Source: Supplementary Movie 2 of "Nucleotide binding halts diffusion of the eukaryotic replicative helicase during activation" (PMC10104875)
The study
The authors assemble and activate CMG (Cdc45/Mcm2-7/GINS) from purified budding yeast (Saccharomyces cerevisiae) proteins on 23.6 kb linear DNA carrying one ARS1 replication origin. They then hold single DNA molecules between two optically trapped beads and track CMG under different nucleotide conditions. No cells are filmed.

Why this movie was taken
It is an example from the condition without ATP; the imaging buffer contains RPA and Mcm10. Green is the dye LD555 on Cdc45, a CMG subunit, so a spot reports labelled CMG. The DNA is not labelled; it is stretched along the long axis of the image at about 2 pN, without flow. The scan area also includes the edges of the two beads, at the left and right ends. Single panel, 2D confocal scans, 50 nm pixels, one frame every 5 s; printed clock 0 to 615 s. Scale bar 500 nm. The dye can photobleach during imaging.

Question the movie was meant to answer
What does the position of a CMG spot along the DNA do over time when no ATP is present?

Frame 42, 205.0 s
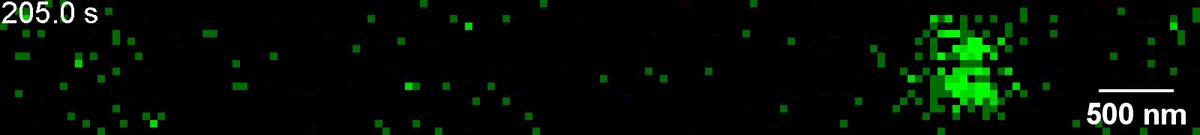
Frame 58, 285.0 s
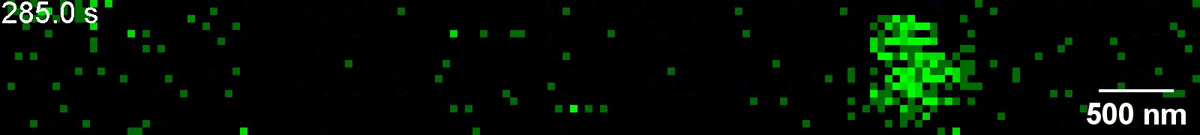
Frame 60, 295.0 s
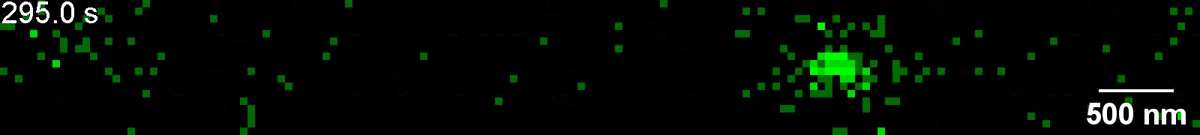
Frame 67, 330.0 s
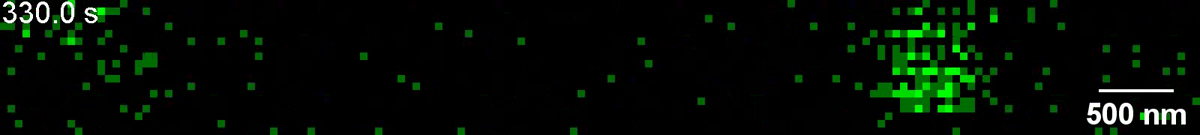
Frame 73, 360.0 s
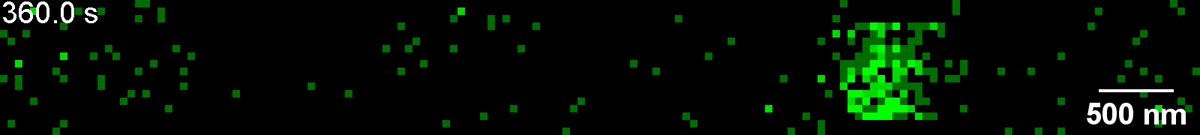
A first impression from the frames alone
The surviving CMG crosses its original site in both directions, so no static ring was left there as a roadblock. Frames: after 205 s the spot lies on the near-bead side of its first site (205 s, 245-260 s), passes to the far side (285-310 s), comes back to about that site (330 s, again near 365-380 s) and leaves again (395-455 s). The notes do not use this to judge what happened at 205 s. Inference: two rings encircling the same DNA should not pass one another. A partner that only bleached and stayed fixed at the site would have blocked the crossing. The partner therefore probably dissociated, was already displaced, or still travels with the survivor as a dark member of a sliding pair. A persistent RPA-coated bubble at the site also becomes less likely.

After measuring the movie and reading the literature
Sliding CMG once crosses its former holding site
In one movie, a DNA replication helicase that had sat still starts to slide at about the time part of its fluorescence disappears, and it later passes once through its old position, so no fixed ring was blocking that position by then, although an unseen sliding ring cannot be ruled out.

CMG, the ring-shaped replicative helicase, is assembled in pairs at an origin. In this ATP-free movie a bright CMG spot sits still for 200 s, then dims and wanders. The first reader argued that it crosses its old position in both directions, so no ring stayed there as a roadblock.

The tests that would settle this, a second colour on the partner ring and a label for RPA, do not exist here, and the two-way crossing failed. What remains is one secure crossing by one molecule in the only ATP-free movie.

That crossing is real. The holding position is known to 17 nm. The spot lies up to 378 nm on the near-bead side, passes the site between 280 and 290 s and goes 755 nm beyond; the bead moves by only 10-20 nm. Four definitions of the site all give exactly one crossing. At 330-335 s the spot only touches the site from the far side, or stays 90-105 nm short if the earlier drift continued. At 365-380 s it is about 110 nm short. It is never above the site after 285 s, which free diffusion allows with probability 0.16-0.20.

If rings on one duplex cannot pass, no fixed ring stood within 150 nm of the site after 290 s: all seven positions tested are crossed by then. This is inference, as is the assumption that there was a partner. It does not date the partner's loss, since from 205 to 280 s the spot stayed at or above the site. It does not separate departure from a dark ring that slides or is pushed; MCM rings can do both.

Brightness falls by about half, to the level of three single spots in other movies. Against a clean two-to-one count, one arm of the pair in Movie 3 stays as bright as the unsplit spot. Dimming and mobility start close together, but the mobility onset is uncertain by up to 40 s. Release by a leaving partner is therefore suggested, not shown. The paper's own counts include diffusive spots with several Cdc45, so pairs are not always held still.

The source paper uses this movie for diffusion without ATP, explained by CMG around duplex DNA. I found no partner or recrossing argument in what I read, and could not match the track to Fig 2c. Hold-then-slide is known for MCM double hexamers and ORC.

Verdict: ordinary diffusion across a former holding site, with a modest argument against a fixed roadblock from one crossing.

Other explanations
1) Dark mobile partner pushed or carried single-file (bleached Cdc45 only, or Mcm2-7 without Cdc45). Bleaching is expected (dCas9-LD555 lifetimes 89 and 141 s) and MCM rings can be pushed by RNA polymerase. Crossing does not test it. Against: bleaching alone does not explain the start of mobility near 205 s. About 0.3.
2) Partner static until some time in 205-280 s. Not excluded; staying at or above the site has probability 0.22 under free diffusion, so no positive evidence either. About 0.1.
3) Static partner throughout, bypassed (a ring on ssDNA, or gate opening). The paper says activated sisters on ssDNA bypass each other, with ATP. No pixel evidence. About 0.1.
4) Reflecting boundary just below the site after 285 s. Free diffusion stays below the site +50 nm with probability 0.20, below the site itself 0.16; a barrier is neither needed nor excluded.
5) Drift: does not explain a 1440 nm excursion, but it does move the 330 s touch.
6) Residual RPA-coated bubble: cannot tell. The 280-295 s passage shows no pause; RPA is unlabelled.

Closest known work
Nearest: PMC10104875 (source, opened): CMG diffuses without ATP; this movie is its example. New here: only the recrossing argument and the near-coincidence of dye loss and mobility, in 1 molecule.
PMC8961423 (opened, passages): MCM double hexamers static at ARS1, a small subset switching to diffusion in high salt; pushed by RNA polymerase, which was never seen to bypass them. Same: hold-then-slide. Differs: not CMG, high salt, no dye loss.
PMC7998030 (opened, passages): single and double MCM both slowly mobile; ORC traces that are static and then diffusive. Differs: not CMG, no recrossing argument.
PMC6634965, PMC5599239, PMC6381796: abstracts only: CMG on duplex and bypass of lagging-strand blocks with ATP.
Eight searches (24-27, 32, 33, 37, 38) found no use of recrossing to judge a lost CMG partner; search covers open titles and abstracts only.

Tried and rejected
Crossing the site in both directions: rejected, 1 secure sign change under all four site definitions. Return to the site at 365-380 s: rejected, about -100 to -120 nm. Bead drift as the cause: rejected. Reflecting barrier after 285 s: not required (P 0.20). Exact same-frame onset of dimming and mobility: not established (mobility 95% about 200-240 s). Pair separation from the wider early spot (219 vs 200 nm): not shown, since clipping widens bright spots and the unsplit Movie 3 spot is also wide (203-205 nm). Clean one-dye/two-dye calibration from Movie 3: failed for its right arm. Match to a Fig 2c trace: failed.

